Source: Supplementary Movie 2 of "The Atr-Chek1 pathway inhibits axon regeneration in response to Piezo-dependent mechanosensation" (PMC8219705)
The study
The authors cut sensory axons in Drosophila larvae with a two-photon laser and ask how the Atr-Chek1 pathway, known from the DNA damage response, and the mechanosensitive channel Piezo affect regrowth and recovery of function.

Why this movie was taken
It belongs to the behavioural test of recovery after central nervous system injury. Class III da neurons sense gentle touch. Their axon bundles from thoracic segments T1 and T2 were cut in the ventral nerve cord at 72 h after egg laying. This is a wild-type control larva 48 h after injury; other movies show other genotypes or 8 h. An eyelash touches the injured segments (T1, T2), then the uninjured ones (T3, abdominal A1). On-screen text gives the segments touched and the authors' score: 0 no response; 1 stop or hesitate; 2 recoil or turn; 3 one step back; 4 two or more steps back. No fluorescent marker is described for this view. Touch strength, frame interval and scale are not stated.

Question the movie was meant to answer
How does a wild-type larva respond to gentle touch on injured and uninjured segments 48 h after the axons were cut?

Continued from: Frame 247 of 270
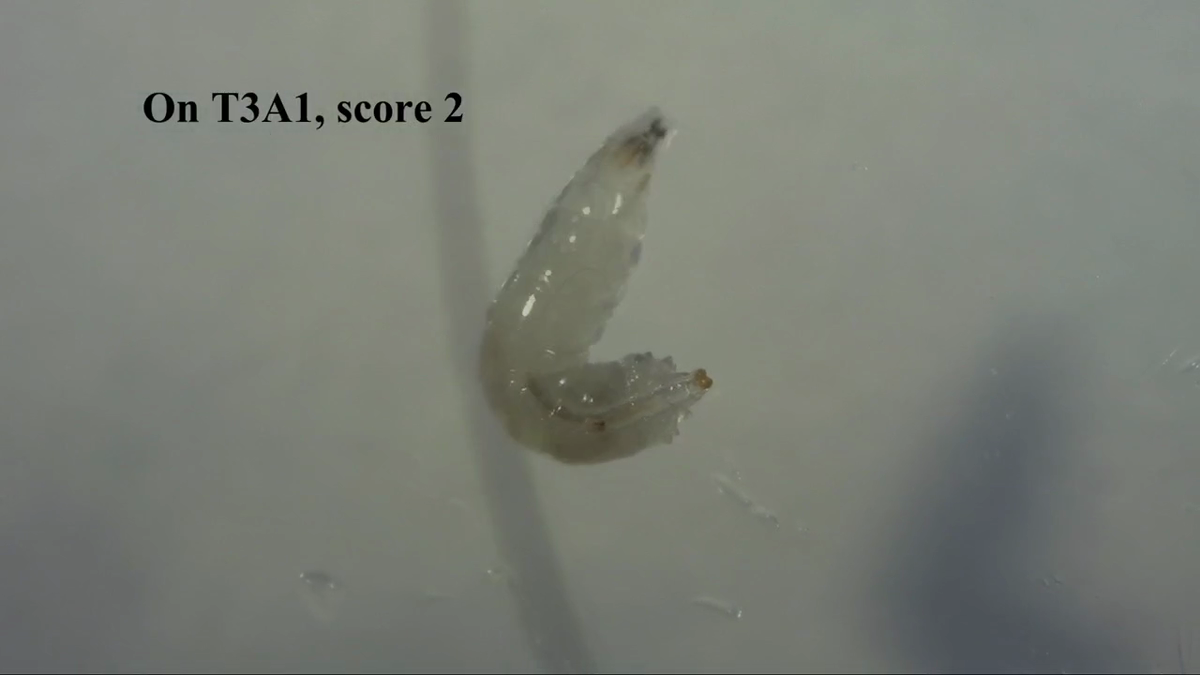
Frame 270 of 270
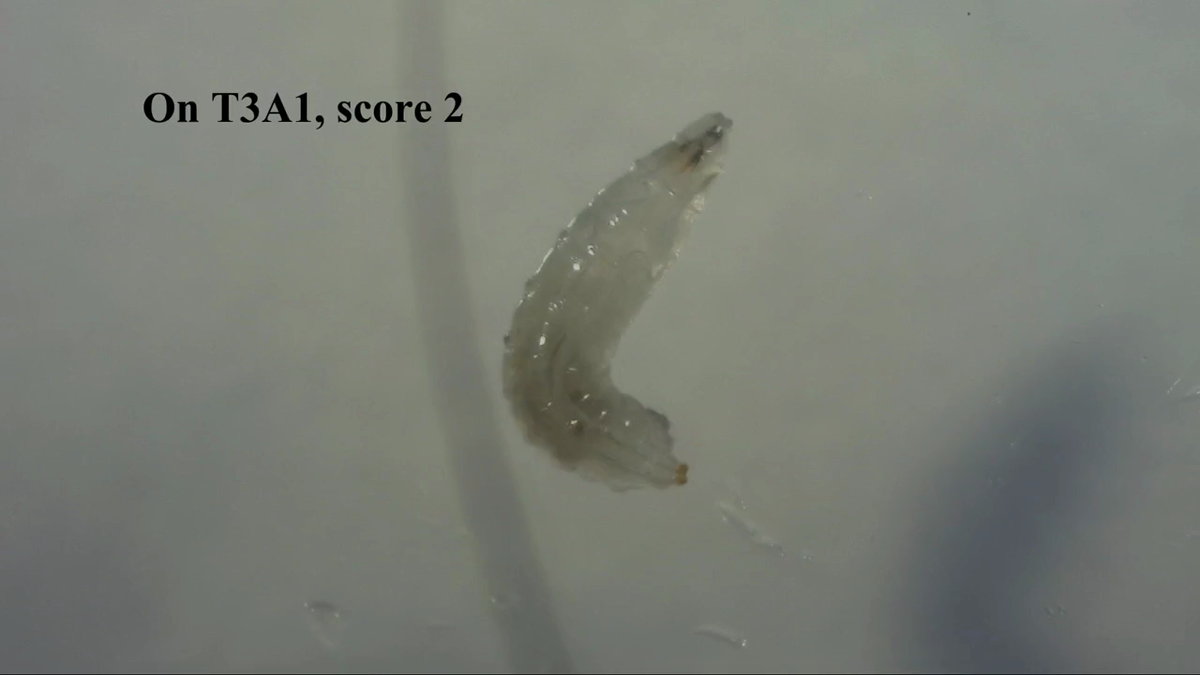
The larva begins to bring its rear into line with its new heading, turning the touch-evoked bend into a lasting change of direction. The mouthparts draw back into a rounded head lobe, push to its tip as the front narrows and reaches farther, then repeat this draw-back and reach; these are probably two reach-and-grip cycles. During the first the tail stays nearly anchored: most of its early apparent movement is a shift of the whole field. During the second, with the field still, the tail swings outward, fastest at the very end, and the tight bend opens to an obtuse angle. Inner-side muscles have probably relaxed and the tail loosened its hold; the swing straightens the body and is not a backward step. In earlier work, larvae complete turns in this order, with an asymmetric front bend first and then waves that move the rear segments into line with the head (PMC3156121). No such wave or full stride is resolved here.

The defocused hair is clear of the body by the end, so the opening is self-driven. Overall, the larva crawled through T1/T2 touch but recoiled and turned after touch near T3/A1, in line with scores of 0 and 2. This fits poor functional recovery at 48 h in this animal, though touch force may differ and axon regrowth itself is not visible.

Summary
Class III da neurons detect gentle touch in the body wall and signal to the ventral nerve cord, where interneurons can interrupt the crawling rhythm (known from other work). Here the T1/T2 axons were cut centrally 48 h earlier, while T3/A1 axons stayed intact. No frame interval is given, so times are frame numbers.

Before contact (frames 1–51), the larva crawled in regular strides, with the head reaching and blunting as the tail advanced. From about 51 to 120 the eyelash crossed the head and anterior thorax, denting the neck at about 80–89, yet crawling went on: the tail's steps ending near frames 31, 72 and 113 were equally long, about a fifth of the body, and evenly spaced. The head swept about 25° to one side at 94–100 as the hair lifted, then straightened. The caption changed at 122, with an edit. The larva crawled on through a first pass near mid-body, then, with the hair near T3/A1, backed up briefly at about 155–167. Its front recoiled sharply at 170–172, turned about a right angle by 180 and nearly reversed by 207–213. The bend then opened onto a new heading, and after about 262 the rear swung toward it.

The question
This wild-type larva did not stop, retreat or change heading after touch at or near the injured segments, but recoiled and turned after touch near the uninjured ones. Frames 62–120 support the score of 0, best at 80–113, where the hair dents the neck and the next stride follows on time. The brief head sweep at 94–100 is the one possible weak response. Frames 155–213 support the score of 2. The contrast fits poor functional recovery at 48 h, since the same animal could still sense touch elsewhere and move its anterior segments. In the paper's Mus101A larva at 48 h, a hair laid across the same head–neck region was followed by head withdrawal and a bend, scored 2, so touch there can evoke a response. The movie answers the behavioural question clearly for this animal, but the cause only partly: touch force and exact segment are uncertain, axons are not visible, and one larva cannot represent the genotype.

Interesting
First, the larva crawled through a neck press although the head's own mechanosensory organs were not targeted. Ablating class III neurons largely abolishes backing from an eyelash touch to the head (PMC7605633), so other head input may not substitute. However, chordotonal and class IV neurons also contribute to withdrawal from very light touch (PMC3514245). Confidence is low; calibrated touch to head, T1 and T2 in cut and sham-cut larvae would test it.

Second, the retreat came only with the hair near T3/A1, following a reach, and not after the earlier pass near mid-body. The response may depend on where the touch falls, on stride phase or on summed input. Confidence is low, because force varied and contact on the first pass is unproven; optogenetic activation of class III neurons in chosen segments at set stride phases would separate these.

Third, the front recoiled as the hair lifted (170–172), and the turn then outlasted firm contact (180–270). Withdrawal, head swings and reorientation are the usual sequence after anterior touch (PMC3514245), so central circuits may sustain the turn; release may itself be a stimulus. I am fairly confident of the persistence, but not of a release response, given the possibly blended frame and possible drag. Timed probe withdrawal with calcium imaging of class III neurons would test it.

